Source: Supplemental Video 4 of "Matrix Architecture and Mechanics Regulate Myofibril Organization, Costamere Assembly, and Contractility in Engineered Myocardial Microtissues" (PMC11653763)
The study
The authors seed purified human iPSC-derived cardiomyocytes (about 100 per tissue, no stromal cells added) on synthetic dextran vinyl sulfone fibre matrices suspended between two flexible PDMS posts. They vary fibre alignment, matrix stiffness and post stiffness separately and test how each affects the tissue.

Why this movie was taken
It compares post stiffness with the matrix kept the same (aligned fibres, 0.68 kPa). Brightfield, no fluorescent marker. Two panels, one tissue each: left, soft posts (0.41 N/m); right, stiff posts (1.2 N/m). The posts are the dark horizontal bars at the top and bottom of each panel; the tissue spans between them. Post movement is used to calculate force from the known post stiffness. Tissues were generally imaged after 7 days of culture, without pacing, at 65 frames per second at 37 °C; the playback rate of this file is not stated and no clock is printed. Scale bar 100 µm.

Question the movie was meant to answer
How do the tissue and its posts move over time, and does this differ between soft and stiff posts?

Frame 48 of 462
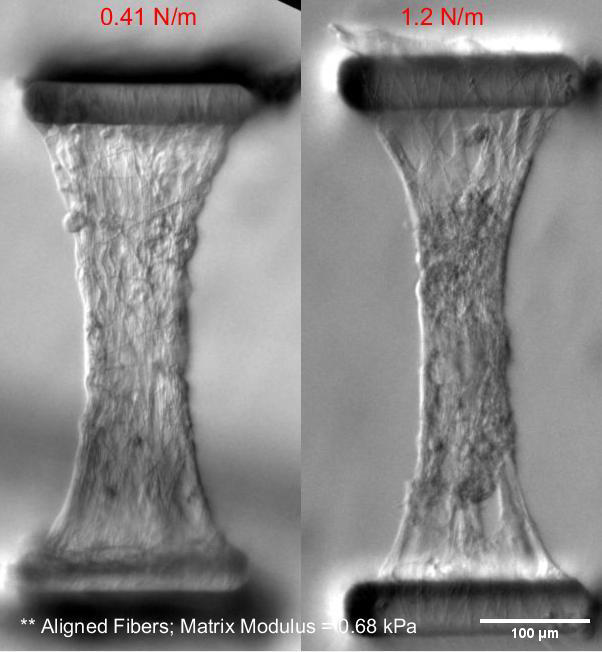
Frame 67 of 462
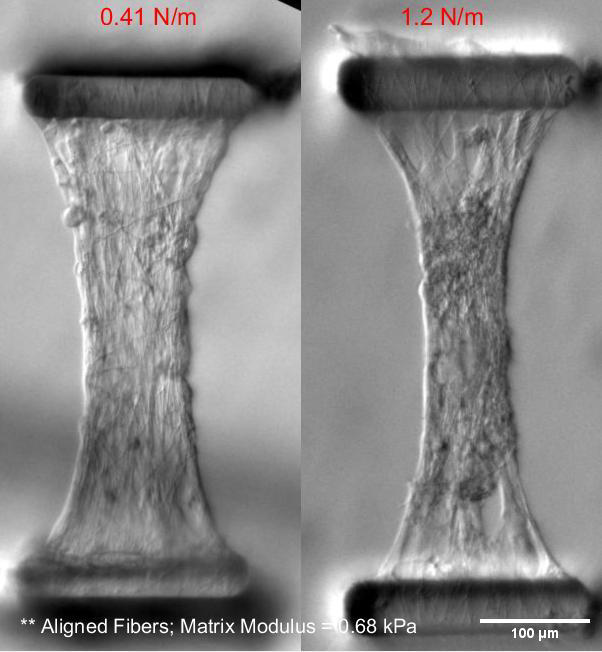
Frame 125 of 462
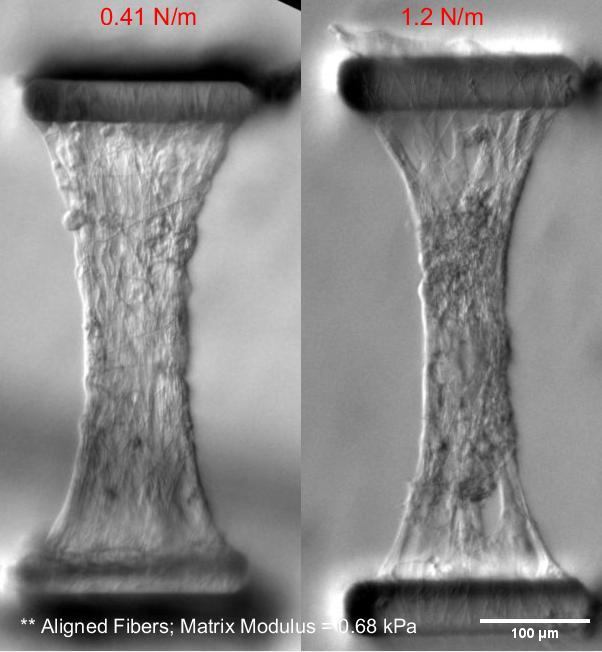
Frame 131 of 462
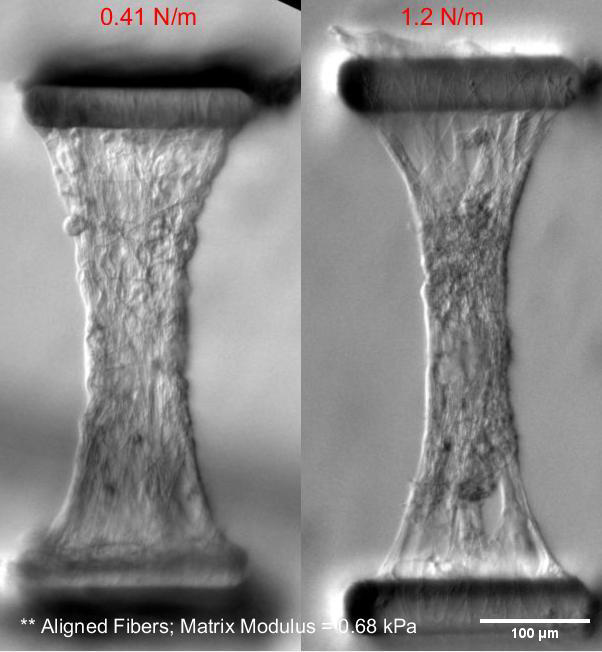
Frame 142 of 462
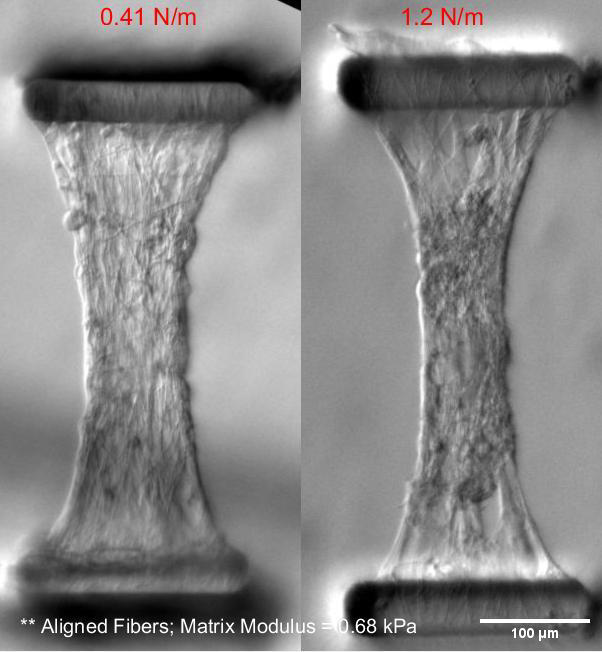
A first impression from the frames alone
The same strands go slack at every systole while the lower tissue stays straighter. Seen: strands that are straight in diastole (frames 1, 80, 198, 277) become wavy or looped in every beat (frames 48, 53, 131, 211, 290, 369, 448), in the same places and with similar shapes, then straighten as the posts recoil. Inference: a strand that buckles as its tissue shortens is not carrying the systolic load. Force is therefore shared unevenly, with strong load paths beside passive fibres or weak cells. Total post force would then hide large local differences. The repeated pattern suggests a fixed structural cause, not random activation.

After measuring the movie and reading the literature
Heart microtissue strands buckle identically with every beat
In one tiny engineered heart tissue on soft posts, lengthwise strands that are straight at rest bend into the same waves and loops at each of six beats, probably because passive strands are squeezed by neighbouring muscle cells, although no label shows what the strands are.

First, what is missing. Nothing in the movie labels fibres, sarcomeres or calcium, and no strand is cut, so which strands buckle, and whether they carry load, is untested. A predicted link between local shortening and local waviness was tested and was not significant (21 boxes, p 0.15).

The buckling itself is real in this one tissue. Strands that lie straight at rest fold into waves and loops at the peak of contraction and straighten as the posts recoil. Systolic texture correlates at 0.98-0.99 across six beats, against about 0.4 with the resting tissue. Alignment falls in all three zones on six of six beats, far outside resting noise, in step with the top post to within one or two frames. Smooth shortening explains only about a quarter of the loss in the middle, but about two thirds in the upper zone.

The contrast with the lower third is weaker than stated. It is straighter throughout, but loses nearly as much alignment as the middle and more than the upper zone, despite shortening only 2.8%. Its left edge visibly crumples. Blur may add to its loss, since its texture weakens at systole.

The likeliest account, at about 65%, is that slender passive strands are compressed by contracting neighbours and buckle at fixed sites. Active strands that change shape remain possible. The reader's load-path argument is half right: a passive strand that buckles carries little tension, so side-by-side strands probably share load unevenly. But upper and lower zones lie in series and carry the same total axial force, so comparing them shows nothing about load sharing. The fixed pattern does favour a structural cause over random activation.

Repeats are limited. Alignment falls in all zones in two of three tissues of this condition; the third (S9) is mixed. Stiffer-matrix tissues show small falls, and the stiff-post tissue becomes more aligned in two of three zones. With one tissue per condition in most cases, neither matrix nor post stiffness can be credited.

In the source text and supplement passages searched, I found no description of buckling. The paper does say post readouts miss cell-level stress, and it models uneven sarcomere strain. The nearest paper opened, MicroBundleCompute, already maps heterogeneous strain in such tissues, and fibre buckling under contraction is known in network mechanics (abstracts only). The accompanying model paper was not found. This is a clear, repeatable instance of a known kind, and only its description here is new.

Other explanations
1. Ordinary rotation and widening under smooth shortening: about 5% as the whole cause. For: about two thirds of the upper drop. Against: a quarter of the middle drop, and discrete loops.
2. Focus shift or out-of-plane tilt: about 10% as the whole cause. For: lower texture energy falls at systole, and the lower zone loses much alignment with little strain. Against: middle and upper energy rises about 10-17%, and single strands are seen as curved lines.
3. Actively contracting cells or myofibrils that bulge or change shape while bearing load: about 18%. For: titin-positive myofibrils run along the fibres; no marker here; weak link to local strain. Against: a strand under tension should straighten (mechanics). Decisive test unavailable.
4. Random activation: about 2%. Against: near-identical shapes on six of six beats.

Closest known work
Nearest opened: PMC10965069 MicroBundleCompute (passages). Same: brightfield strain mapping including fibroTUG tissues, 'consistently reveals heterogeneous contractile behavior'. Left as new: only the description of beat-locked, same-shape strand buckling in one tissue; the buckl keyword gave no hit in the returned passages.
PMC13492994 (opened, passages): 16 metrics on the fibroTUG dataset, including heterogeneity; output was cut short, no buckling in what was returned.
Abstract openings only, not opened: PMC11244807 (compressive instability in fibre networks under contractile cells, model), PMC10131159 (buckling fibres rectify active stress, theory), PMC6868165 and, also checks, PMC12973349 (collagen buckles in compression). Same mechanism class, not beating heart tissue.
Jilberto et al., the accompanying model paper, was not found, so whether it treats fibre buckling is unchecked.

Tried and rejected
Phase-correlation post tracking underestimated motion (0.45 px) and was discarded. Bottom-post template tracking read -0.1 px because the box included the fixed caption, so 'shortening' in a check is effectively top-post motion; optical flow near the bottom post gives about 7 px. Flow strain beside the posts is an edge/caption artefact and was excluded. The idea that waviness simply scales with local shortening was tested and not supported (zone order; 21 boxes, rho 0.33, p 0.15). S9 was mixed and does not support generality.

